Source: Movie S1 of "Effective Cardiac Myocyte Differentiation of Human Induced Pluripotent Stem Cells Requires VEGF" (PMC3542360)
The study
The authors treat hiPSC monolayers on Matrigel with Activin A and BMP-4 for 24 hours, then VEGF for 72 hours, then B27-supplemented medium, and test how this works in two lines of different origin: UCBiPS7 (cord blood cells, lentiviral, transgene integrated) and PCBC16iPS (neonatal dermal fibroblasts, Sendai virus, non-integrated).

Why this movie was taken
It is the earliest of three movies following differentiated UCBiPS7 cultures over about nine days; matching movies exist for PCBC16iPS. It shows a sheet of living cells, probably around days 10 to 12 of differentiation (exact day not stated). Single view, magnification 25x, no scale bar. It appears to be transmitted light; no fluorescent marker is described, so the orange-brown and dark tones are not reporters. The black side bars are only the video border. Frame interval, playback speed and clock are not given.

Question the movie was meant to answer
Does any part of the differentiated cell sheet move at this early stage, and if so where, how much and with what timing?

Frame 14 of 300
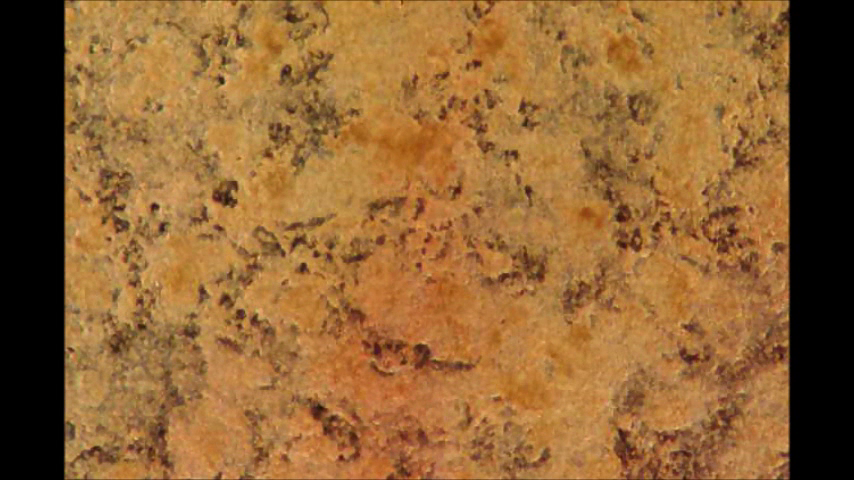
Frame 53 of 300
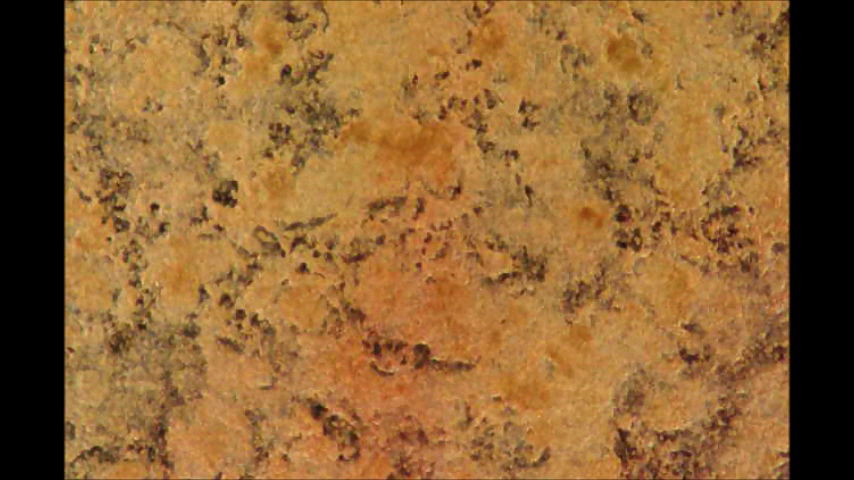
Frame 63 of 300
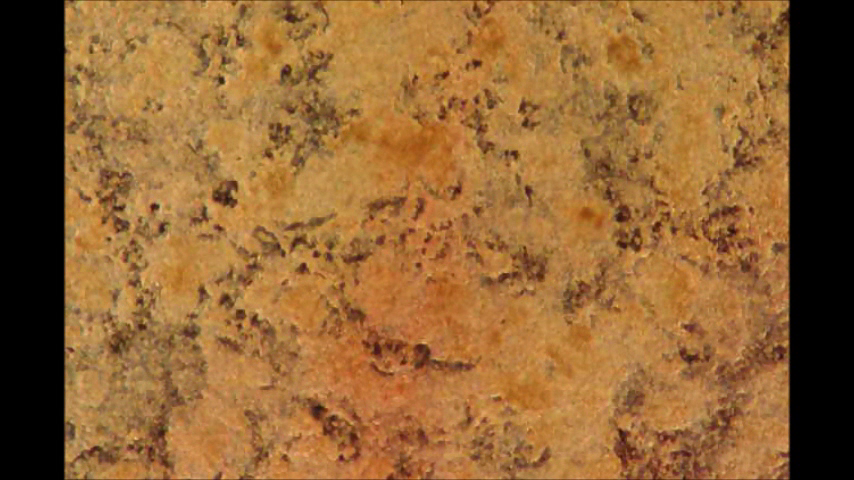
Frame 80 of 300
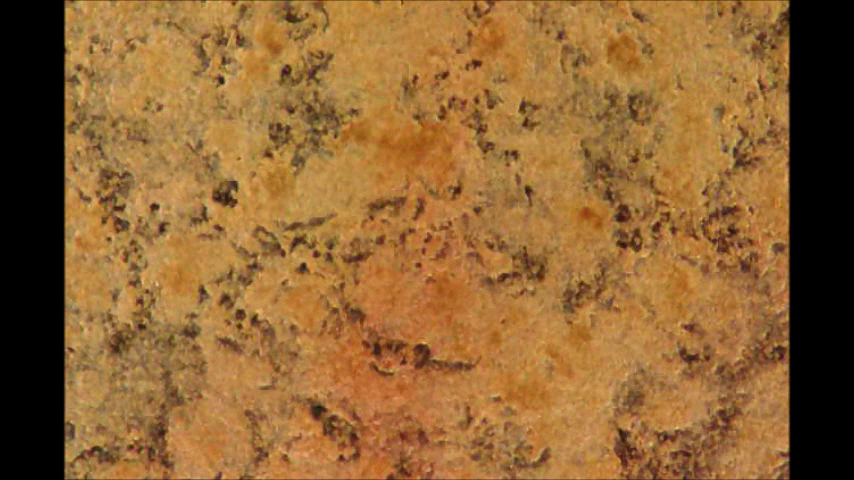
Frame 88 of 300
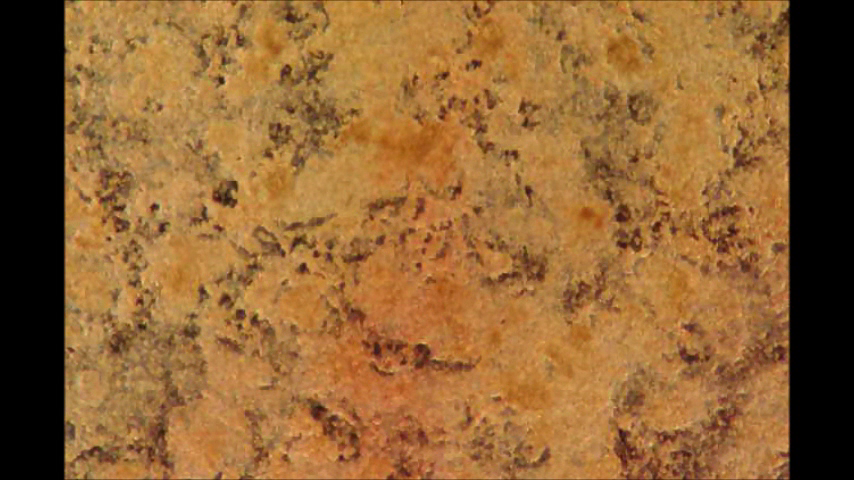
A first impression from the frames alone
At this early stage the sheet already beats, as small islands that each keep their own interval. Frame-to-frame tracking recorded in the notes shows local shortening and recoil repeating four or five times at fixed places, while most tissue between them stays still. Mean intervals run from about 61 frames (strip) through 62, 65 and 72 to nearly 80 (central patch). Well-coupled cardiac muscle normally settles on one rhythm, so several stable rates in one field point to separate pacemakers joined weakly or not at all. The shifts are only one to three per cent of the compact cluster's width, so by eye the sheet looks static and a beating-area score could miss them. That the islands are muscle is inferred from the rhythm, since no marker is present.

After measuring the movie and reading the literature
Newly beating heart-cell islands keep several separate rhythms
In one movie of a stem-cell-derived heart-cell sheet on its first day of beating, small islands beat at three or more steady rates, although several separated places already share one rhythm.

On its first day of beating this sheet looks still to the eye, but it is beating. Tracking small blocks finds repeated inward pulls of about 0.4 to 0.9 pixel at fixed foci, with quiet tissue between them. Of 580 blocks, 38 carry a strong rhythm; noise with the same short-term correlation gives none or one. Duplicate frames every five frames and encoder jumps every 90 do not match the periods, and the colour channels agree.

The islands do not share one rate. Twenty-two blocks repeat at 64 to 66.5 frames, eleven at 61 to 62.5, four at 71 to 72.5 and one near 80. In all sixteen outside the largest group, the uncertainty range excludes 65. Of 78 pairs among 13 sites, 59 slip in phase from beat to beat. The three main groups also appear in each half of the movie, though single values move by up to 1.5 frames. The first reader's numbers are largely right, with two weak points: the slowest rate rests on three beats, and 61 against 62 is undecided.

The reading that each island keeps its own interval goes too far. Five places on the left share 65.0 frames, and six pairs among them are firmly locked; thirteen other pairs are undecided. The field is better described as a mosaic of three or more rhythms, some held in common.

None of the four other movies opened shows this. In three, every strongly periodic block shares one period (97, 394 and 570 blocks), and removing it leaves no shared second rate. In the day-5 movie two regions with unequal intervals keep a lag of 11 frames over three beats, which suggests coupling. These fields differ and may have been chosen as sheets, so joining up over days is an inference, and there is only one day-1 field.

The best explanation is that patches of self-paced heart muscle form first and are not yet all connected. That they are muscle, and that missing gap junctions separate them, is untested: nothing here was stained, blocked or imaged for calcium.

The source paper already says isolated contracting areas appear first and expand; none of the six figures opened shows rates or lags. Independent beating that becomes synchronous on contact is established in cultured heart cells. In the mouse embryo the first foci generally share one rate, a contrast worth noting. This is a measurable new case of a known behaviour, with modest interest.

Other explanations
1. Codec, duplicate-frame or drift artefact: about 1%. For: duplicates and keyframe jumps exist. Against: they recur every 5 and 90 frames, colour channels agree, and a shared artefact cannot give several rates.
2. One true rhythm blurred by noise: about 2% for the whole set. Against: 16 of 16 out-of-group blocks exclude 65 and 59 of 78 pairs drift. For, on close pairs only: C-D, D-L and E with the 65 group are undecided, so 61 versus 62 and 65 versus 66 are not separate rates on this evidence.
3. One coupled source with block or growing delay (Wenckebach-like): about 5%. For: only 3-5 beats per site. Against: D drifts through A's phase without capture.
4. Passive pulling: explains weak shared motion near a focus, not foci with different periods. It could, like slow conduction through other cells, produce fixed lags in the 65 group; the movie cannot tell which.
5. Field choice explains much of the day-1 versus later contrast: about 40%. Different fields or dishes may be shown, so maturation is untested.

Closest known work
Nearest is the source, PMC3542360 (opened): same movie, isolated contracting areas that later expand. Left as new: measured rates and lags, at least three rate groups in one field.
PMC517946 (opened, passages): rat cardiac cells beating independently synchronise after contact; engineered chambers.
PMC8178324 (opened, passages): human embryonic-stem-cell and mouse work; clusters with different intervals synchronise when joined and part when separated. Same principle, made clusters.
PMC3123623 (opened, passages): myocytes joined through fibroblasts conduct more slowly; delays are milliseconds, ours about 8-13 frames.
PMC5059139 (opened, passages): mouse cardiac crescent, asynchronous calcium before beating, but first beating foci generally share one rate; ours do not.
PMC4710702 (opened, passages): regional calcium synchrony in iPSC clusters falls with time on the plate; different preparation.

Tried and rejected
Whole-field modes and spectrum suggested one rhythm near 65 frames; block fits showed this is only the largest group. Phase-randomised surrogates set aside as a null. Locking of F-G, A-K and A-J, suggested by steady lags, did not pass the stricter pair test and is now called undecided. S3 best periods of 42 frames are a doubling of 21, not a second rate.

